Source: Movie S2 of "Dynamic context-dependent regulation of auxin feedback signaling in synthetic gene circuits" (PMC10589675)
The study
The authors rebuild a plant auxin feedback circuit in budding yeast (Saccharomyces cerevisiae) and film it in microfluidic devices with switchable media. The Arabidopsis activator MP (ARF5) drives a synthetic promoter, psynAUX, which controls a reporter and the repressor sBDL (IAA12/BDL fused to a yeast SSN6 repression domain). Auxin (IAA), through the receptor TIR1, targets sBDL for degradation.

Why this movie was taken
It is the "-GE" (no gene expression effect) condition: MP and TIR1 are expressed constantly and only auxin is switched on and off periodically, in 2-h cycles according to the text. Left panel: DIC image of yeast packed in a trap (whole traps are 500 × 500 µm). Right panel: the fluorescence image; red is constitutive mCherry, cyan is destabilized GFP (deGFP), which reports psynAUX activity; the brightest areas look white. The printed clock runs from 0 to 2800 min, about 10 min per frame. No scale bar or auxin on/off marker is visible in the first and last frames.

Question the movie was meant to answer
How does the deGFP signal behave over time and across the yeast population when auxin is pulsed while MP and TIR1 expression is held constant?

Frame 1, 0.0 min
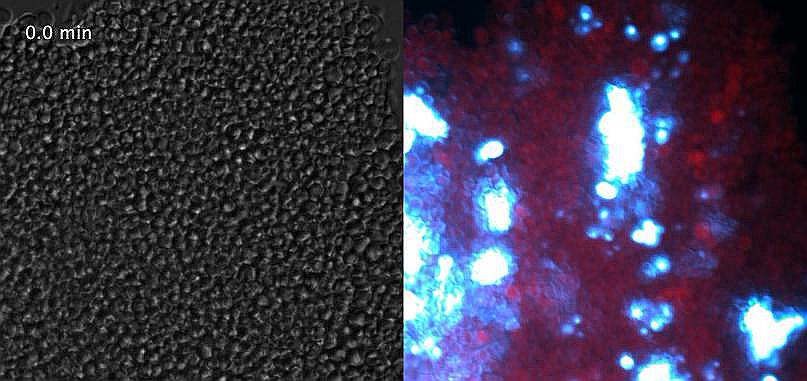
The yeast carry a transplanted piece of plant auxin signalling. The activator MP binds psynAUX and drives both deGFP and sBDL, and sBDL is recruited to MP and silences the same promoter through its SSN6 domain, so the circuit restrains itself. Auxin acts as a glue between TIR1 and sBDL: the yeast's own SCF ubiquitin ligase then tags sBDL for the proteasome, and MP is freed. Because deGFP is itself short-lived, its level should follow recent promoter activity, falling by degradation as well as by dilution as cells divide. With MP and TIR1 made constantly, pulsing auxin tests how repressor loss and resynthesis alone shape the output, and whether cells respond together.

At the start the population is far from uniform. Cells fill the trap almost wall to wall, yet most show mainly constitutive mCherry, so psynAUX is probably largely repressed in them. A minority express deGFP so strongly that the signal saturates, hiding differences among them, and a broader group toward one side is at intermediate levels. The high expressers sit in compact or elongated clusters beside dim neighbours that presumably receive similar medium. Daughters stay near mothers in a packed trap, so these clusters may be lineages sharing an inherited promoter state. Whether auxin is present now cannot be told.

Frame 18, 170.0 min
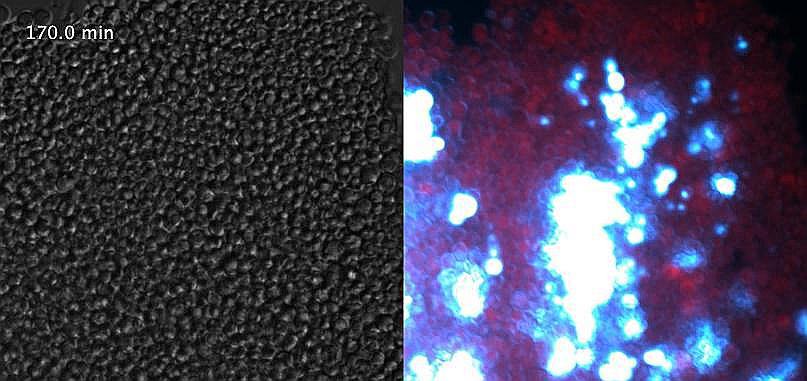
Unsaturated cells all over the trap gain deGFP together, so psynAUX output is rising collectively even though cells start from very different levels. Followed as they move, roughly seven in ten brighten over any 50 min, in every part of the trap and fastest at about 80-130 min. mCherry shows no matching change, which argues against a focus shift. Auxin-driven sBDL loss would do this, but a change in nutrients or temperature could too, and the auxin phase is not marked.

The large central cluster roughly triples its saturated area as growth carries it downstream. The packed layer spreads only fast enough to double in about six hours, so division adds little: cells at its margin are probably crossing into strong activity and joining it, with glare exaggerating the outline. Since deGFP is short-lived, psynAUX must be firing there now.

Scattered cells upstream and on the flank also become small bright groups, mostly after about 80 min, while growth expels the bright cluster nearest the exit. Neighbours showing mainly mCherry stay dim, perhaps because they have less MP or TIR1, or more sBDL, so a shared push still meets unequal cells.

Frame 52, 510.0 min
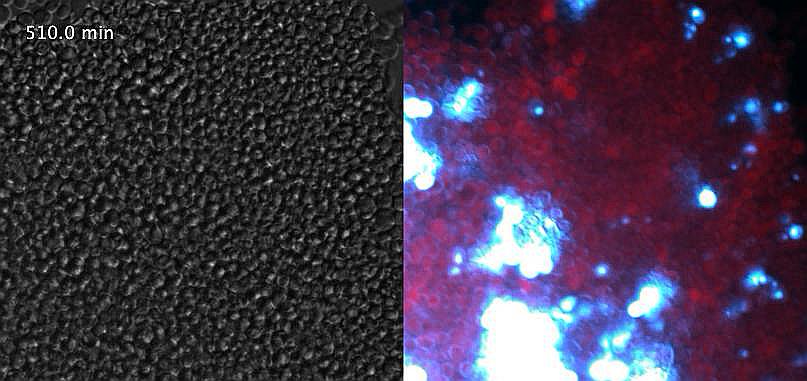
The shared rise stalls, and lineage replacement by growth becomes the main visible change. Between about 230 and 370 min unsaturated cells on average stop gaining deGFP: little more than half brighten over 50 min, against seven in ten before. A weaker collective rise follows at about 370-500 min. The slowing and recovery appear in most of the trap at once and are much slower than a 2-h auxin cycle.

Growth carries the large deGFP-positive cluster out of the trap, and the smaller cluster behind it expands and takes its place. In turn, a pair of large, bright cells upstream acquires a patch of intermediate neighbours, some reaching saturation by 450-510 min. New psynAUX-active groups can thus arise from a few cells, probably by division plus gradual loss of repression.

One flank cell brightens to saturation over several hours among dim neighbours without founding a bright colony. Slow division, or daughters that re-silence psynAUX, could explain this.

The brightest clusters do not visibly dim, but saturation would hide it. The mCherry-dominated area widens largely because bright cells leave and dim upstream cells refill the space, so falling total deGFP overstates any return of sBDL within cells.

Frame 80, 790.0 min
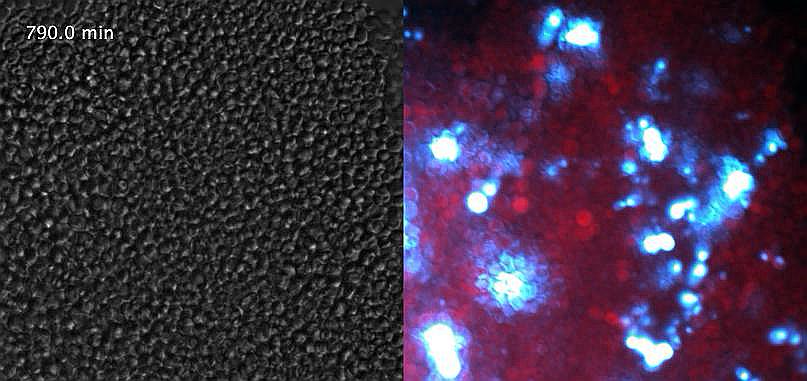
Repression first holds and then gives way across the trap at the same time. From about 500 to 660 min unsaturated cells show little net gain of deGFP, nearly as many fading as brightening. After about 660 min cells rise in every part of the trap, three in four over any 50 min, so a common influence is acting on the MP/sBDL balance. It may be auxin, although the interval between this rise and the previous one is well over two hours.

A patch of previously dim cells in the middle of the trap begins making deGFP by about 560 min, ahead of the general rise. As it is carried along it brightens and enlarges over nearly four hours, its core approaching saturation. No bright founder precedes it, so related cells probably inherited a similar MP/sBDL balance. Its dim rim may be weaker expression, or light scattered from the core.

On the flank, active single cells become pairs or small clumps, and most new groups appear after 650 min, as part of the common rise. Nearby cells rich in mCherry but without deGFP suggest that promoter repression, not a general inability to express protein, keeps many dim. Local cell state sets how far each lineage responds.

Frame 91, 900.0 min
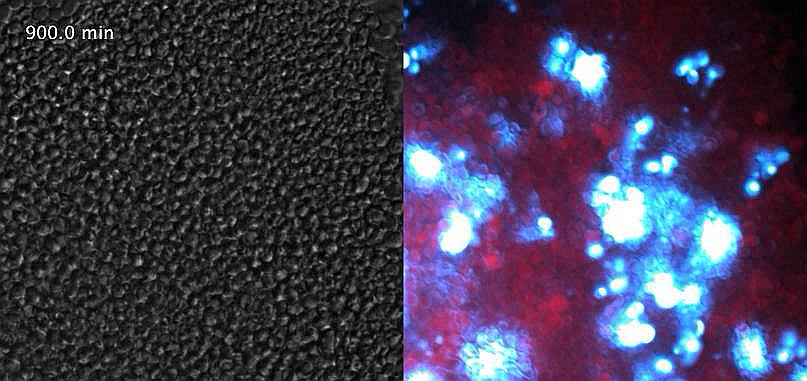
More cells are escaping repression than division alone can explain, so the active population on the flank is growing mainly by recruitment. One bright cluster there expands its saturated core severalfold in 110 min, while the packed layer spreads so slowly that it would need seven to eight hours to double; glare adds to the apparent size. From about 830 min, dim cells between this cluster and its neighbour rise together to intermediate deGFP, joining the two. These cells probably share a similar MP/sBDL balance; the circuit has no obvious signal to pass activation between neighbours.

Separate groups also brighten: a few upstream cells, a patch between two bright clusters on the opposite side, and an isolated cell with faint companions. These unconnected rises belong to a trap-wide rise that began near 660 min, as expected if a shared input such as auxin is lowering sBDL. It slackens toward 900 min, when average gain among unsaturated cells reaches zero, so the collective push has lasted about four hours rather than one hour of a 2-h cycle.

The central patch stays active as growth carries it downstream, while nearby mCherry-rich cells remain deGFP-dim, so the response still depends on cell state.

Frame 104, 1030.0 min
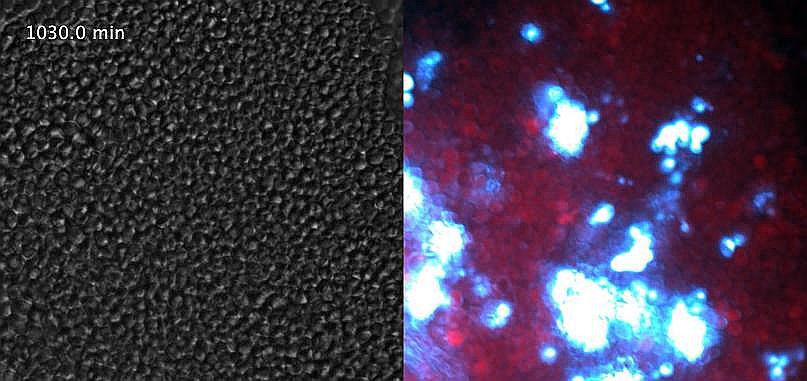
The collective rise is over, and psynAUX output now falls in some lineages while it deepens in others. From about 900 to 1010 min unsaturated cells lose contrast on average and only about half still brighten over 50 min, against three in four in the preceding hours. This is a shared downturn on top of local differences, as expected if sBDL is rebuilding in many cells, though the auxin phase is unknown.

On the outer flank a small group fades from about 910 min and is faint by 1030 min, while an adjacent cell or pair stays bright. Because deGFP is short-lived, this probably reports falling promoter activity; displacement is less likely, since the dim group remains visible. It coincides with the general downturn, so it need not be a private event.

The brightest lineages resist. Intermediate cells bridging the two large clusters keep brightening as they travel downstream, many near saturation by 1030 min, which supports sustained loss of repression there. An upstream handful of bright cells fills in to a saturated clump, dim cells just below it start making deGFP around 990 min, and a nearby pair or trio enlarges severalfold, though glare adds to its outline.

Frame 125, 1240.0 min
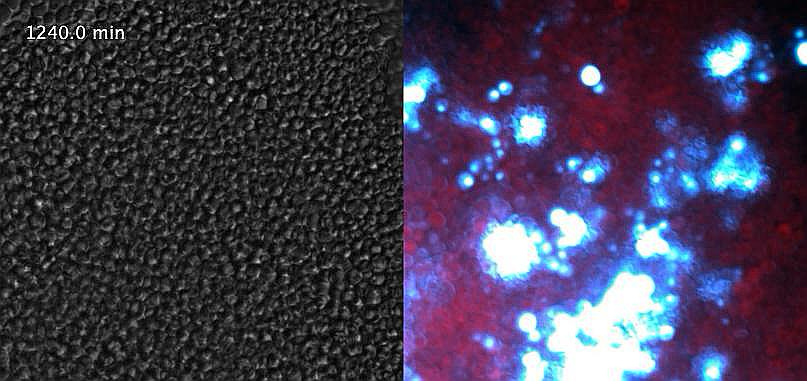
Many more cells are escaping repression in another trap-wide rise, and the active population renews itself upstream as fast as growth expels the old clusters. From about 1010 min unsaturated cells gain deGFP in every part of the trap, roughly seven in ten over any 50 min, and they are still rising at 1240 min. A common influence therefore favours activation, possibly low sBDL under auxin, yet the rise outlasts a 2-h cycle.

Below the saturated upstream clump, a faint patch breaks up into separate bright cells between about 1060 and 1100 min. Many are saturated by 1140-1170 min, and they merge into one large active mass as they move downstream. Growth is too slow here for division to supply this in under two hours, so dozens of cells must be losing sBDL control in parallel.

From about 1140 min, two broad patches on the outer flank and scattered cells on the opposite side also rise. mCherry-rich neighbours stay dim. Active cells should also be making more sBDL, so it is probably degraded efficiently there, or outweighed by MP.

Fates still differ: an isolated upstream cell becomes a small cluster, while a large round cell stays saturated with only a small companion for about 140 min, perhaps dividing slowly.

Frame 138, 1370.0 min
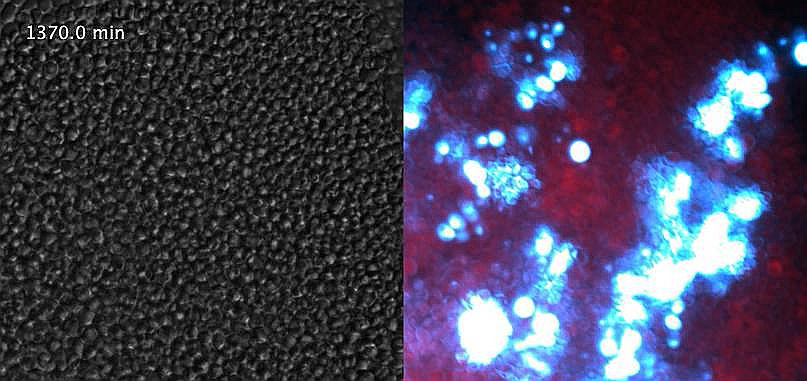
Loss of repression spreads through the outer-flank cells during the last part of a trap-wide rise, then the population pauses. Faint and intermediate cells between the flank patches brighten from about 1260 min, and by 1330-1370 min a nearly continuous deGFP-positive band joins them to the cluster downstream. Several separate foci intensify within it, so parallel escape from sBDL control, plus some division, fits better than one expanding founder; glare helps fuse their outlines. Growth carries the huge active mass out of the trap by about 1350 min, and more active cells enter upstream.

Across the trap, average gain among unsaturated cells falls to zero near 1320 min and turns slightly negative. Established activity on the flank carries on through this pause, so a shared change shifts many cells without overriding the strongest ones.

Some lineages were already losing output. A compact clump on the opposite side spreads and loses its saturated core while cells beside it brighten, probably because deGFP synthesis no longer keeps pace with degradation. The large round cell remains saturated, yet its small companion fades by about 1350 min; if that was a daughter, it may have re-silenced psynAUX, though moving out of focus is possible. Slow division would spare the large cell dilution.

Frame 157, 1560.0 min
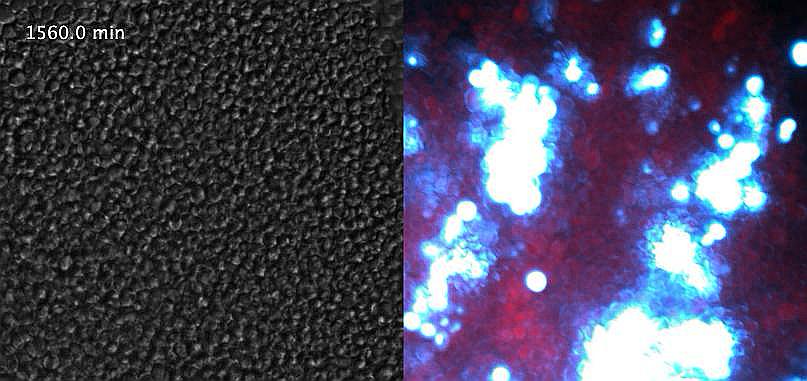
Recruitment out of repression is now fastest upstream, where a loose group of active cells becomes a large, elongated, almost wholly saturated mass. Dimmer cells between its bright foci fill in from about 1430 min and the core fuses by 1530 min. Because several foci strengthen together, parallel escape from sBDL control plus division again fits better than one expanding clone, though glare helps close the gaps. The flank band saturates the same way before growth carries much of it out, and new small groups light up upstream after about 1460 min.

These gains belong to another collective rise. The pause lasts until about 1420 min; afterwards about three in four unsaturated cells brighten over 50 min in all parts of the trap, so a common influence is again favouring activation.

Near the opposite edge, two groups go the other way and leave only faint deGFP by 1560 min. Psynaux output there is probably falling, although growth may have pushed part of the outermost group out of view.

The large round cell travels downstream for 190 min, saturated and without a visible bright daughter. It has probably stopped or nearly stopped dividing, which would spare its deGFP dilution, while mCherry-rich neighbours stay repressed.

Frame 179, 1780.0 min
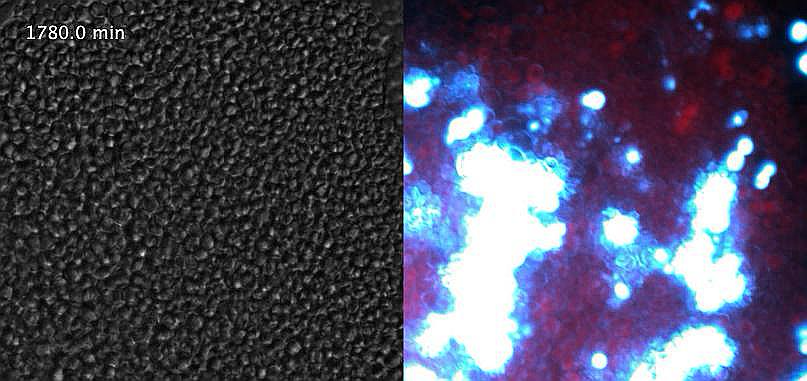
The active population consolidates while the collective rise lasts, then turns down together. Until about 1650 min most unsaturated cells brighten; after that nearly as many fade as brighten, average contrast falls most steeply near 1750 min, and the dimmest cells across the trap lose signal too. mCherry shows no parallel fall, so psynAUX output is probably dropping in many cells at once. The cause could be returning sBDL, but the auxin phase is unmarked.

Before and through this change, parallel loss of repression joins separate groups. The elongated mass lengthens and fuses with a neighbouring group around 1670-1710 min, while several bright foci on the opposite side join into a chain; glare helps close the gaps. These saturated lineages show no dimming, though saturation would hide it. Growth carries them downstream, leaving mainly repressed, mCherry-positive cells upstream.

Activation also stays local. One compact clump keeps a core of similar size for about 200 min, while a faint patch just downstream rises only to intermediate deGFP. Two isolated cells go from faint to saturated within roughly 70-150 min without bright companions, so single cells can cross the threshold alone, probably through chance differences in MP, TIR1 or sBDL.

The large round cell leaves the trap after 1670 min, still saturated.

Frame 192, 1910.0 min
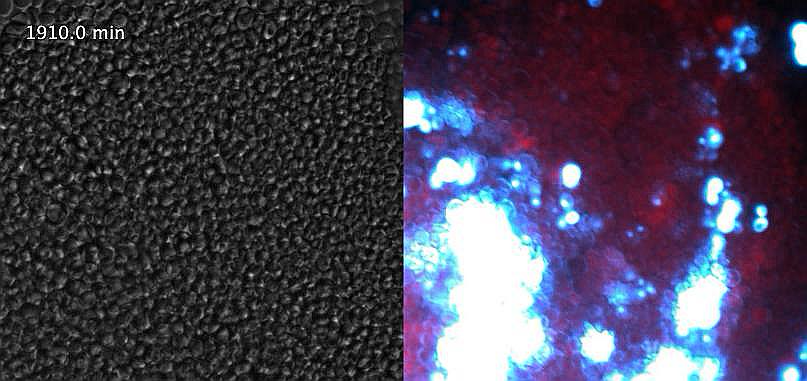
Single cells leave the active state during a trap-wide downturn, and the population starts to recover just before the interval ends. Until about 1860 min unsaturated cells show little or no average gain; after that they begin to brighten together again.

An isolated deGFP-saturated cell upstream of the compact clump fades from about 1820 min. Once below saturation its signal over background halves about every 20 min, leaving it faint by 1880 min and nearly lost by 1910 min. Dilution is far too slow for that in a layer that doubles over several hours, so psynAUX shutdown with rapid deGFP turnover would fit, but cell death or movement out of focus would look similar. On the outer flank a pair also dims enough to show internal detail.

Other cells gain. The dim group beside the fading cell rises to intermediate deGFP, cells just below a steadily saturated cell near the main mass brighten, and dim cells near the upstream edge resolve into several bright ones by 1890-1910 min, at the start of the general recovery. Another cell brightens to bridge the flank pair and cluster.

The compact clump keeps a similar core, and the main mass stays saturated as growth carries both downstream. A shared rhythm and individual cell state are thus both visible.

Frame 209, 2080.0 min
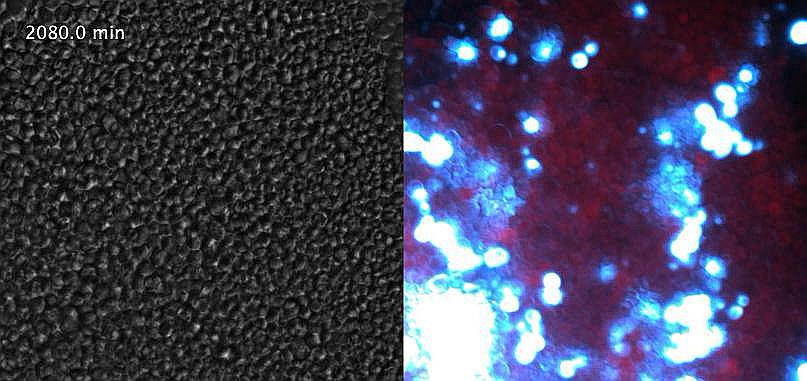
Unsaturated cells throughout the trap escape repression together in one of the strongest collective rises. From 1910 to 2080 min about three in four brighten over any 50 min, in every part of the trap and fastest near 1960 min. Such breadth points to a common influence on the MP/sBDL balance, perhaps auxin, but the steady gain over nearly three hours shows no dip at the nominal 2-h cycle; deGFP may still smooth small swings.

On the outer flank, a faint patch brightens steadily from about 1940 min to a broad field of intermediate deGFP by 2080 min. Many cells rise together without a bright founder, suggesting relatives with a similar balance answering the same push.

Just downstream, a modestly bright cell saturates within about 30 min and becomes an elongated clump. An isolated saturated cell becomes a two-lobed pair by 2000 min, both lobes bright, so it probably budded and its daughter kept the active state, unlike the faded companion of the large round cell.

Upstream, the small group becomes a saturated chain, and scattered cells near the edge light up from about 1970 min. Growth expels the compact clump and much of the main mass, while central mCherry-positive cells mostly stay repressed, so the push does not reach threshold in every lineage.

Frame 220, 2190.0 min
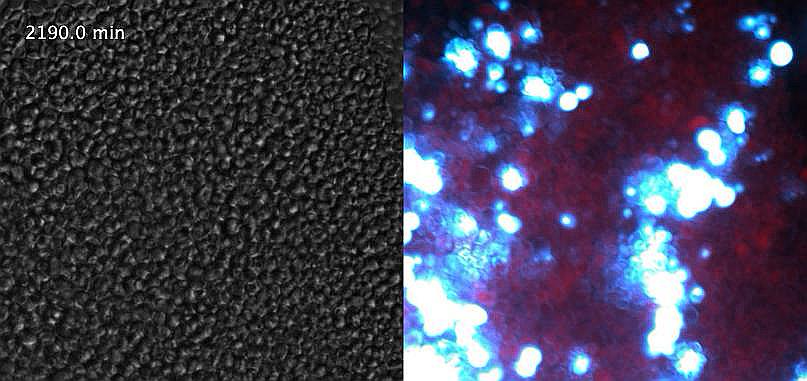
The intermediate outer-flank lineage crosses into strong psynAUX activity as the collective rise comes to an end. Cells at its downstream end saturate first, by about 2100-2120 min; from 2140 min, individual cells deeper in the field intensify, and by 2190 min its core joins the elongated clump below. Piecemeal brightening suggests related cells reaching the same MP/sBDL tipping point at different times, with glare helping close the gap.

A second intermediate field, on the opposite side, behaves alike at a lower level. It gains about a quarter in deGFP signal to about 2160 min, with only some cells saturating, and then levels off. Average gain over all unsaturated cells reaches zero at about the same time. This shared slowing fits a common change, perhaps sBDL beginning to rebuild.

Single cells also switch on. A barely visible central cell becomes a distinct deGFP-positive cell by about 2150 min, and an upstream one saturates without bright companions. Upstream groups fill in while the two large downstream masses largely leave. Cells nearest the exit travel two to three times as far as upstream ones, as expected when each dividing layer adds to the push, so established active lineages are expelled fastest there.

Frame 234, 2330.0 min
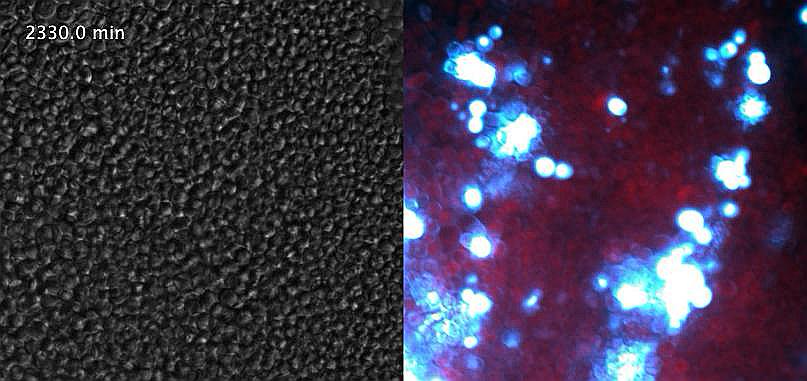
A trap-wide downturn has set in, with average deGFP contrast falling among unsaturated cells throughout these 140 min. Only about half still brighten over 50 min, against three in four during the preceding rise, and the change appears in every part of the trap while mCherry is unaffected. A common drop in psynAUX output, perhaps through returning sBDL, is likely.

The small central cell that had lit up by about 2150 min fits this pattern. It stays distinct until roughly 2240 min, then becomes a dimmer, lobed patch by 2260 min and remains weak. It probably divided while promoter output fell, so deGFP turnover and dilution won, although a focus change could contribute. The opposite intermediate field peaks near 2250 min and then dims slightly as it nears the exit.

Individual lineages still differ. A faint cell on the opposite side rises steadily to saturation by 2330 min, two neighbouring upstream groups close into one saturated clump, and the cluster below enlarges its bright core. An isolated saturated cell and a saturated pair gain no clear bright progeny in 140 min, suggesting slow division or dim daughters.

Growth also expels the large downstream masses, so total deGFP falls for two reasons: lost cells and weaker output.

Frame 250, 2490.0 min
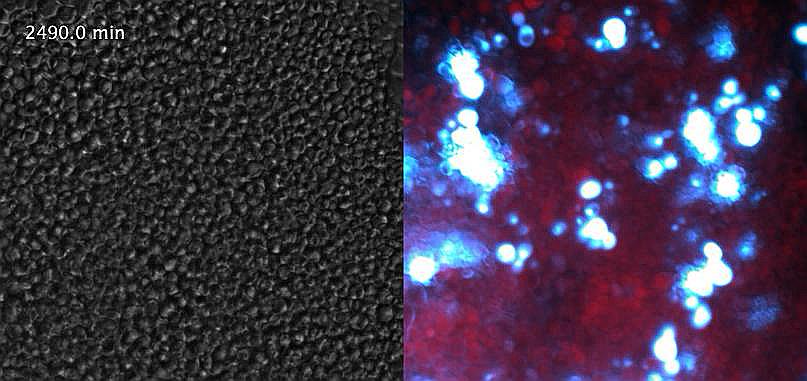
The downturn ends near 2380 min and a new collective rise begins, with single cells founding active lineages as old ones leave. After the turn about three in four unsaturated cells brighten over 50 min, in all parts of the trap, so a shared influence is again lowering repression.

In the mid-trap, a cell barely visible at 2330 min makes detectable deGFP by 2360 min, slightly ahead of the general turn, and saturates by about 2410 min; bright lobes beside it form a clump by 2490 min. It probably budded and passed on the active state. The saturated cell just upstream gains only faint company, so similar surroundings still give different outcomes.

Loss can be faster than gain. One saturated cell drops between 2360 and 2380 min to a faint outline, then vanishes. That is abrupt for promoter shutdown plus deGFP turnover, so lysis or a focus change is at least as likely. The previously stalled pair becomes a smaller-glare trio, suggesting division with dilution.

Near the upstream edge, faint cells merge into a saturated strip, and another cell enters and saturates. Growth expels the large masses, leaving mCherry-rich, deGFP-dim cells near the exit even as fresh activity builds upstream.

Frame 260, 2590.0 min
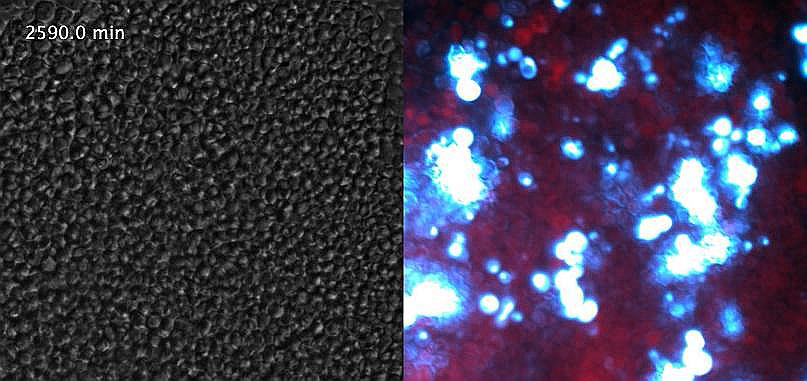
A collective rise continues, and loss of repression fills in cells around existing active foci. Unsaturated cells gain deGFP on average in every part of the trap, fastest near 2500 min, so these local events share a common push.

Beside the bright cluster below the main mass on the opposite side, a dim patch gains deGFP from about 2510 min. Several spots intensify within it, and by 2570-2590 min it forms one elongated, mostly saturated mass. The intermediate flank field saturates broadly by 2560 min. The packed layer takes about seven hours to double, so division can supply little of this in 100 min; parallel escape from sBDL control must dominate, with glare exaggerating the merging. Yet a small patch just downstream reaches only intermediate deGFP by 2560 min and then levels off, so the same push gives unequal outcomes.

In the mid-trap, the saturated cell that had gained only faint company now has bright neighbours from about 2540-2560 min, so its earlier difference from the founder clump was at least partly delay. Either its daughters switched on late or nearby relatives did.

An unsaturated upstream cell keeps deGFP around a dark interior, probably a large vacuole that excludes it.

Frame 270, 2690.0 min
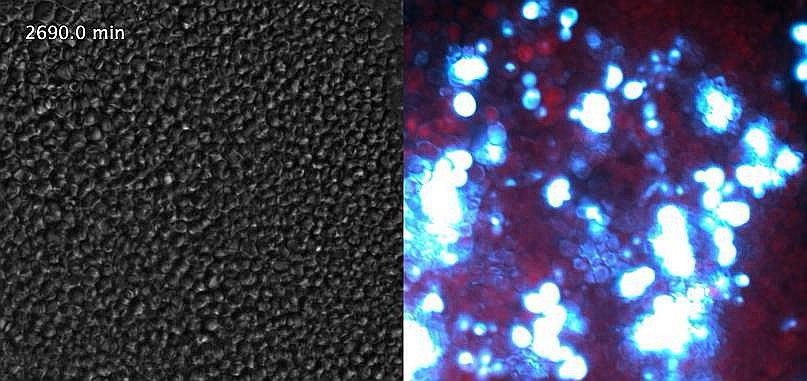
The collective rise reaches its end, and a weakly active group is now clear enough to follow. In the mid-trap, a rosette of cells beside the saturated pair gains deGFP from about 2620 min, its median signal increasing by about a third by 2690 min, until individual outlines with darker interiors, probably vacuoles, stand out. The cells brighten to similar levels without a bright founder, as expected of relatives sharing an MP/sBDL balance. A cell just upstream, however, climbs to near saturation.

The rosette follows the wider population, in which unsaturated cells still gain deGFP on average until close to 2690 min. Upstream, two cells saturate by about 2660 min, an intermediate field develops a saturated core and the outer chain fills in. This breadth fits a shared input that has lowered sBDL for about five hours, longer than a 2-h auxin cycle.

Exceptions remain. Right beside the rosette, two small deGFP-positive cells fade after about 2640 min. The lateral arm of the large mass downstream also breaks into dimmer cells from about 2660 min while its core stays saturated, suggesting falling psynAUX output at that edge, though growth may also spread the arm apart. The saturated pair still gains no bright progeny.

